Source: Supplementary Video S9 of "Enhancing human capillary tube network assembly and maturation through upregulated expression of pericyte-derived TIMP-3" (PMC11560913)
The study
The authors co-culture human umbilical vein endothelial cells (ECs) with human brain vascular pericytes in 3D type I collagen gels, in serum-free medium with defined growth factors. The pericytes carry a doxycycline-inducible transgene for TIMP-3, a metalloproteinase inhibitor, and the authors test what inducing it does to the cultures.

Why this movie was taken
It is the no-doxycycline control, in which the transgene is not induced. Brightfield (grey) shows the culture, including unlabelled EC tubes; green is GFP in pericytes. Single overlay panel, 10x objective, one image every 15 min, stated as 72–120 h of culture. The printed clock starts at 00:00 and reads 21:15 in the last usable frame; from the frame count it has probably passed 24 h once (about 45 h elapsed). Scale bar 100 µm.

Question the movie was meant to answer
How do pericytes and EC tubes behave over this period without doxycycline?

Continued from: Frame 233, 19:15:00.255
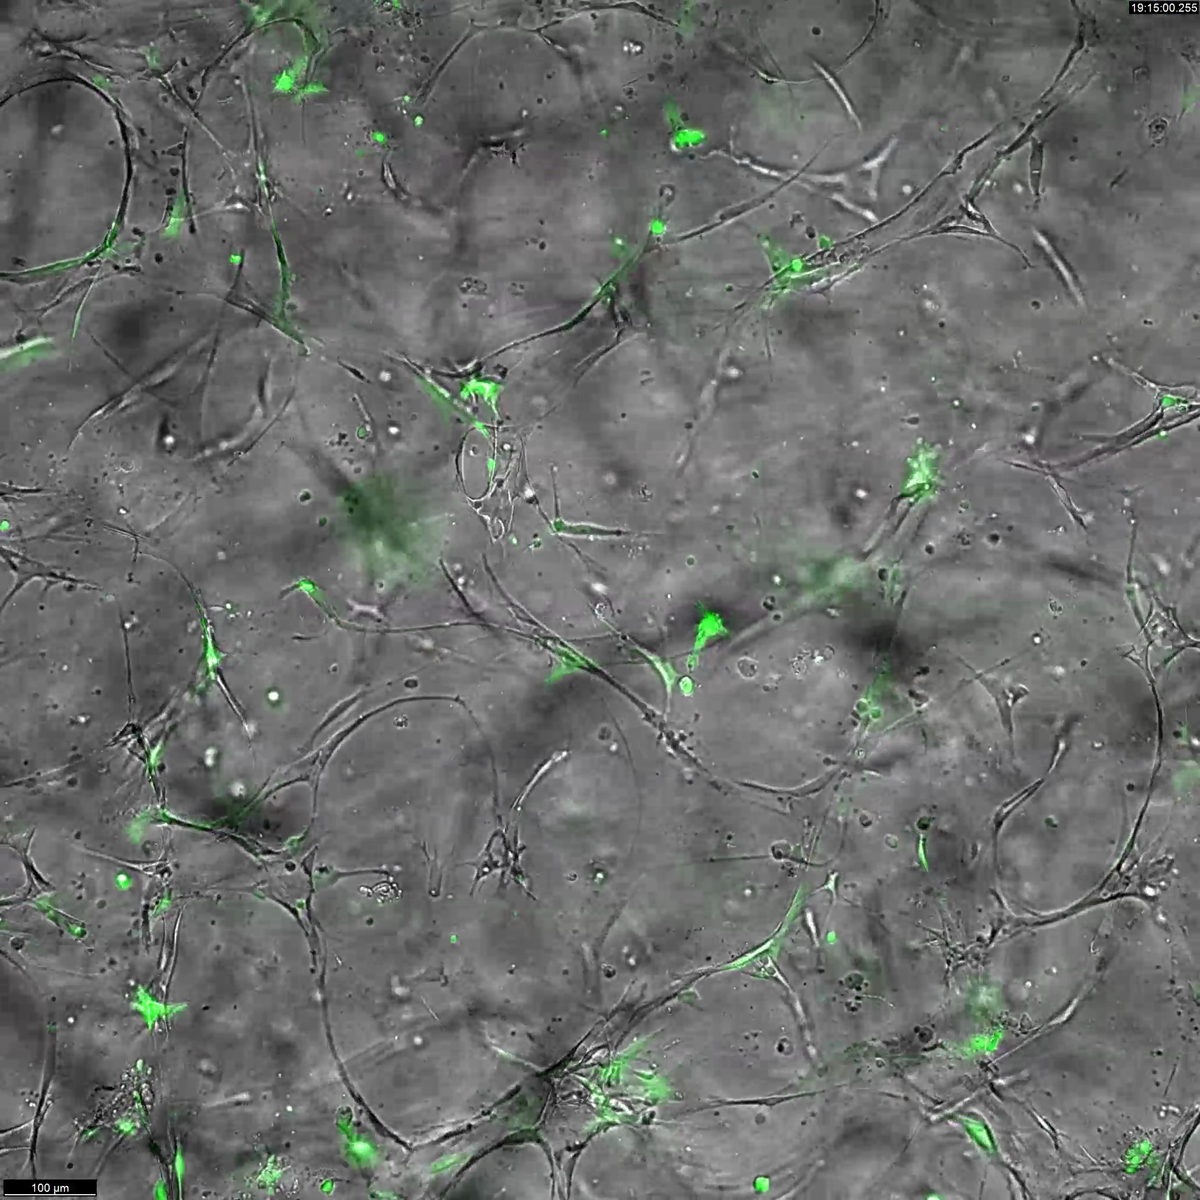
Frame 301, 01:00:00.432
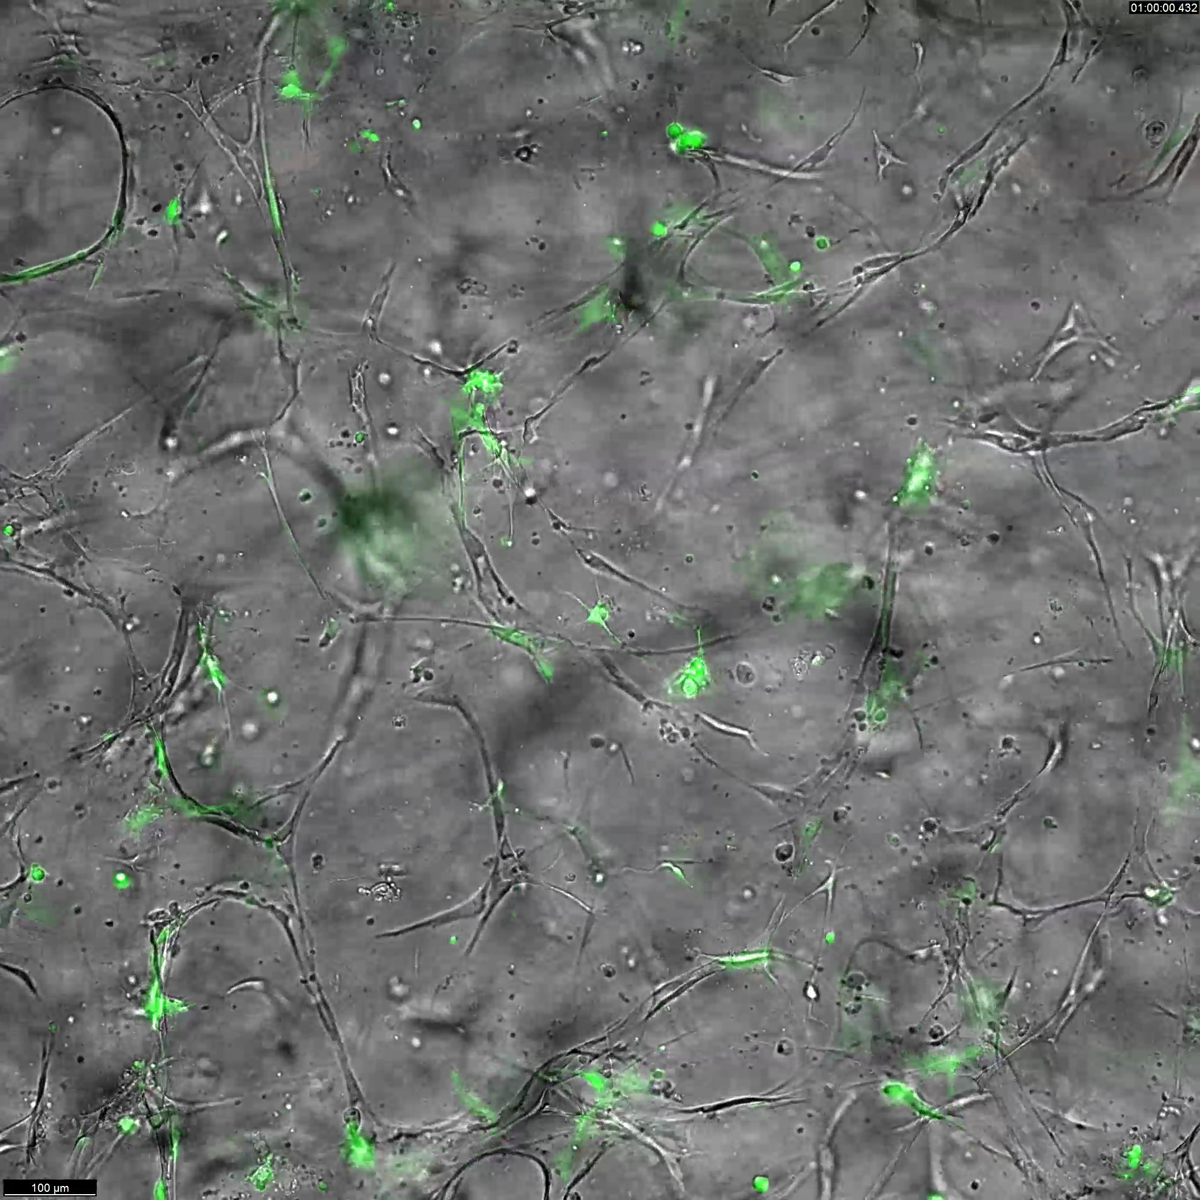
The network keeps turning over, with ECs losing central tubes while building new routes at its edges. The central tube stays continuous for roughly four hours, then thins and breaks into strands, and the right-hand loop also loses stretches of wall. Matrix proteolysis, failing junctions or EC death could cause this; focus may hide thin remnants. Meanwhile, ECs close a loop at the upper tubes with GFP along one side. A strand appears to rejoin the central tube's head to the segment above, so that link may be re-forming.

Pericytes also leave tubes. The one on the short branch slides to its far end and rounds into a small stellate cell, while the EC segment drifts free. At the lower fork, another draws in its upper arm and shortens into a strip as the downward branch detaches. The spiky pericyte finally travels, about 50 µm toward the central tube, trailing a thin process, but remains in the gel as that tube fails.

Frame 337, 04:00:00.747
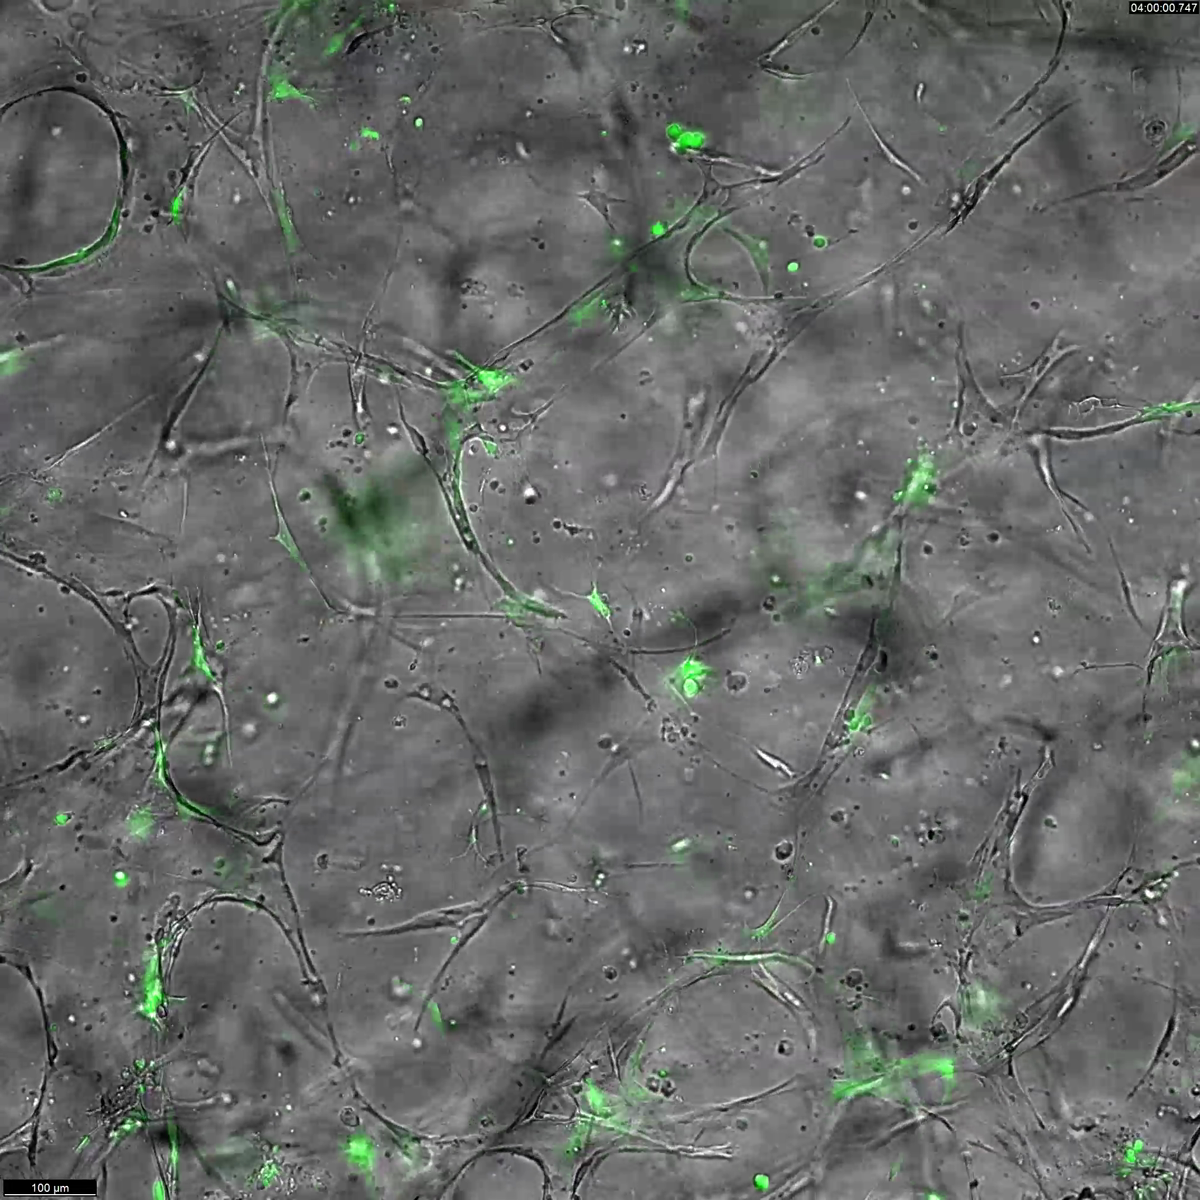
The ECs rebuild links at the head of the central tube while other branches still come apart. In the second half of the interval, strands from the left-hand hub and the upper loop line up at that head, supporting the suspected re-forming link. The pericyte there broadens across the meeting point and down the wall, where it could stabilise new contacts, although focus changes too and shared lumen remains unproven. Farther down, a left-central branch, carrying only a small branched pericyte, lets go of its three-way hub after about an hour and ends free, probably through failed junctions or contractile pull.

Pericytes redistribute along tubes. One below the right-hand branch slides steadily about 100 µm down to just short of the lower tube, fast enough to fit adhesive crawling, perhaps along a remnant matrix track. The pericyte already there roughly doubles in length along the wall. The spiky pericyte draws in its trailing process and fans out, but its travel stalls in the gel.

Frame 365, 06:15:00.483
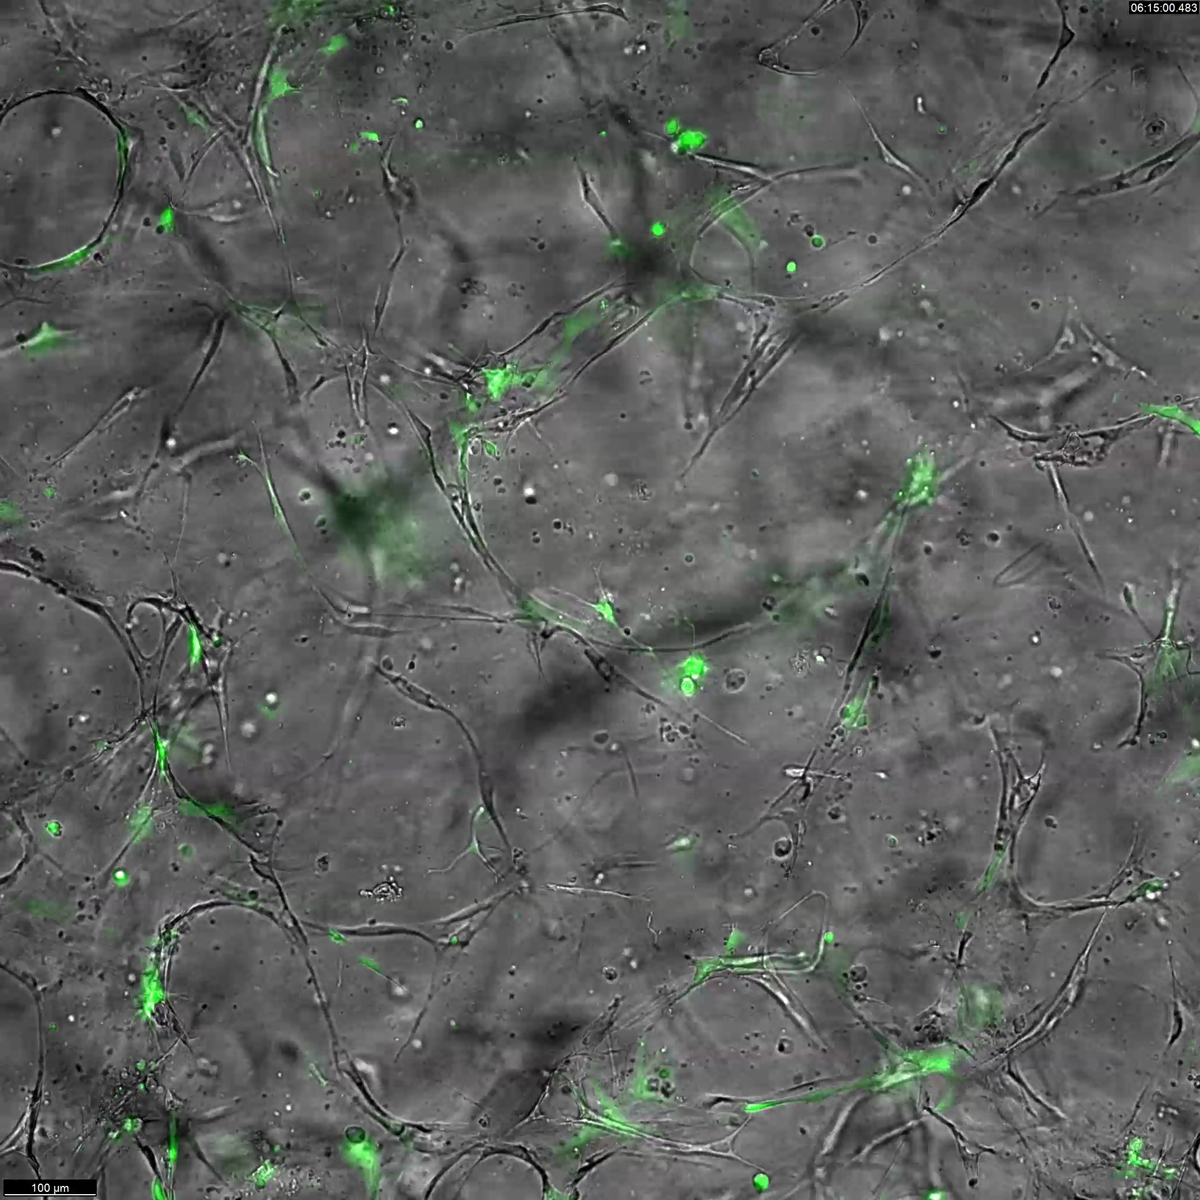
The ECs are exchanging connections rather than simply losing them. The three-way hub's right-hand strand shows a gap within about half an hour, while its left branch lengthens by about 50 µm and appears to meet the lower-left tube. The left-central branch, which had ended free, grows back to this hub within roughly the first hour, so that detachment was reversible. At the central tube's head, a second strand toward the upper loop thickens beside the first, probably adding a parallel route. The upper strand from the left-hand hub becomes discontinuous while a lower one gains continuity. The right-hand hub turns ragged as round bodies gather, and its lower branch looks barely attached, perhaps through EC death or failing junctions; focus changes make thin gaps uncertain.

The pericyte crawling downward reaches the lower tube and joins the one already there. Another, to its lower right, progressively extends a long process along an EC strand toward the bottom hub, nearly doubling its length, consistent with adhesive spreading. The spiky pericyte contracts again without leaving the gel.

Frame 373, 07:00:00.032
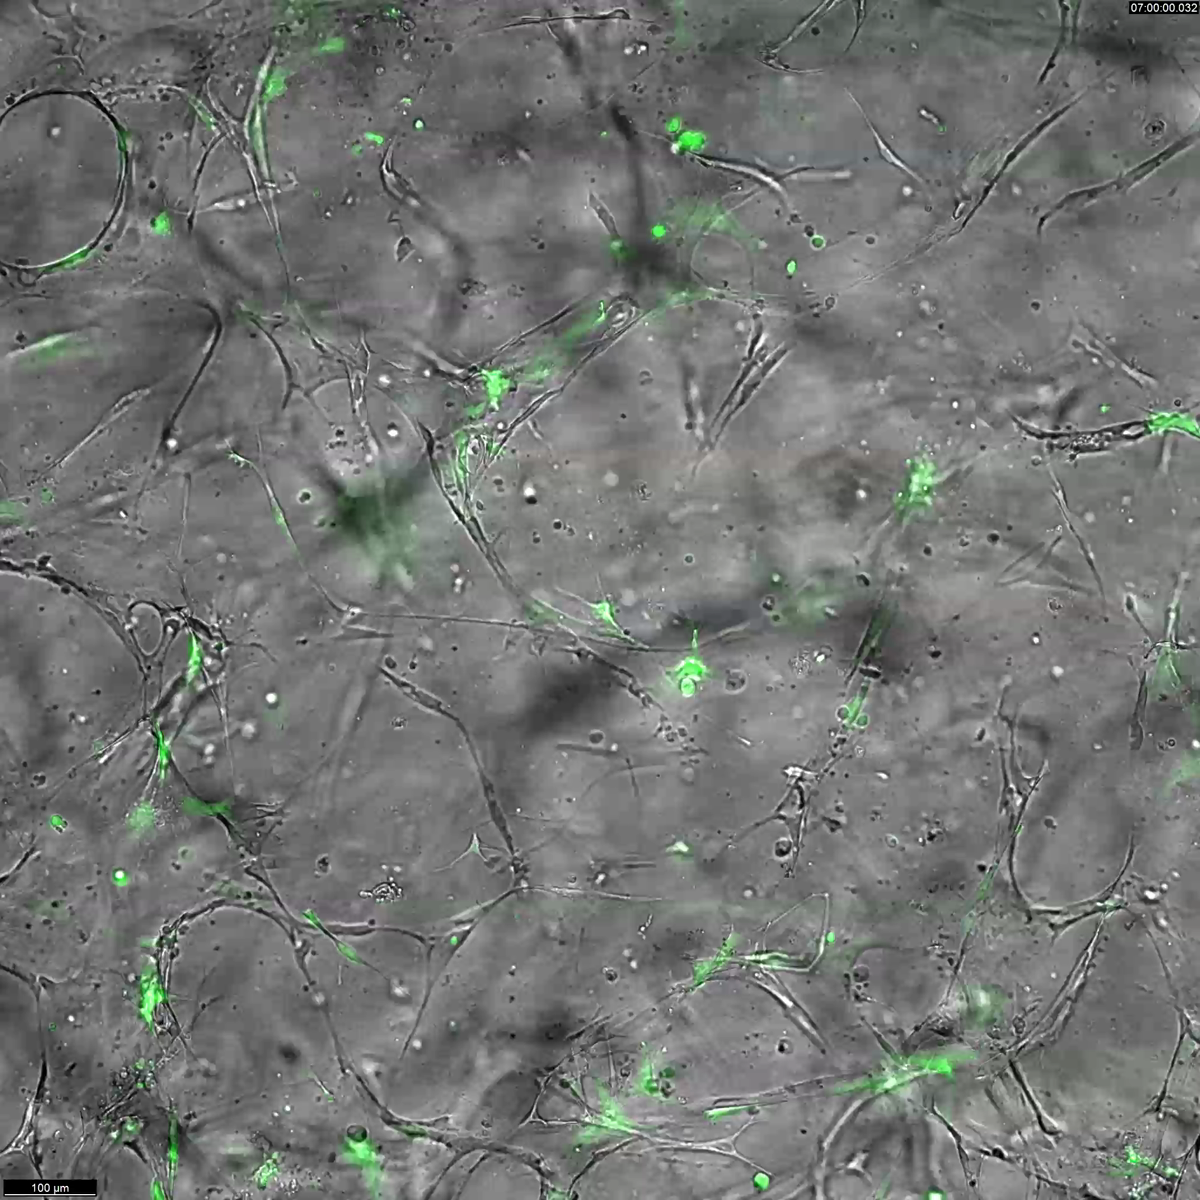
The pericytes keep reshaping faster than the ECs rewire over these 45 minutes. At the left edge, a pericyte stretches progressively from a pointed, compact cell into a longer strip, consistent with adhesive spreading. Just beneath the lower-left tube, GFP that lay in two pieces becomes one oblique band reaching the tube, perhaps a pericyte attaching to its wall. The small pericyte on the left-central branch instead gathers its curved arm into a compact stellate shape. The spiky pericyte sends a clearer thin process toward the central tube, but its body stays in the gel.

The EC loop and the head of the central tube hold their layout, with GFP still across that junction. At the three-way hub, the right-hand strand looks continuous again in the last step, so its gap was either reversible or only a matter of depth. A focus shift in that step coincides with many apparent breaks, including a gap in the GFP strip on the lower tube, so none is firm evidence of regression.

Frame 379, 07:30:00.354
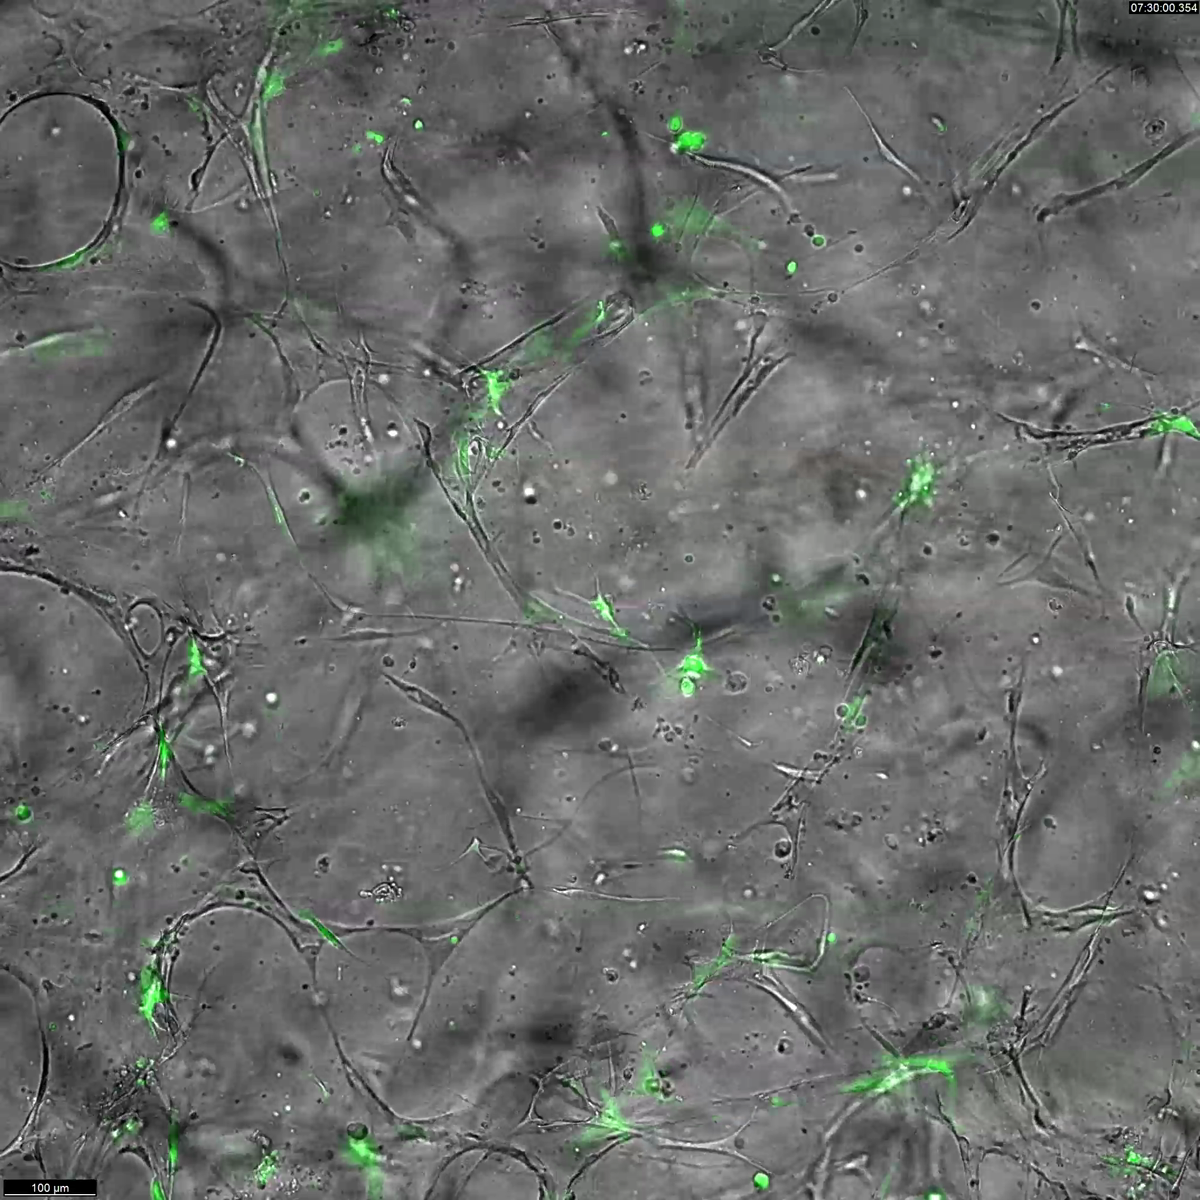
The pericytes make only small shape changes over this half hour, while the EC network keeps its main routes. The head of the central tube stays joined to both strands toward the upper loop, with GFP still across the meeting point, modestly strengthening the case that these links persist for hours; a shared lumen is still not shown.

The spiky pericyte alters its lateral projections around a stationary body and keeps its thin process pointed toward the central tube, so it is still probing without becoming recruited. At that tube's lower end, the small pericyte looks slightly more elongated along the strand, consistent with continued adhesive spreading.

Just below, an EC strand appears to lose its ragged far end in the last 15 minutes, leaving a cluster of round bodies beyond the new tip. That could be retraction or death of the end cells, but focus shifts in the same step, so regression is unproven. The fading of the thin GFP-positive tail on the lower tube carries the same doubt.

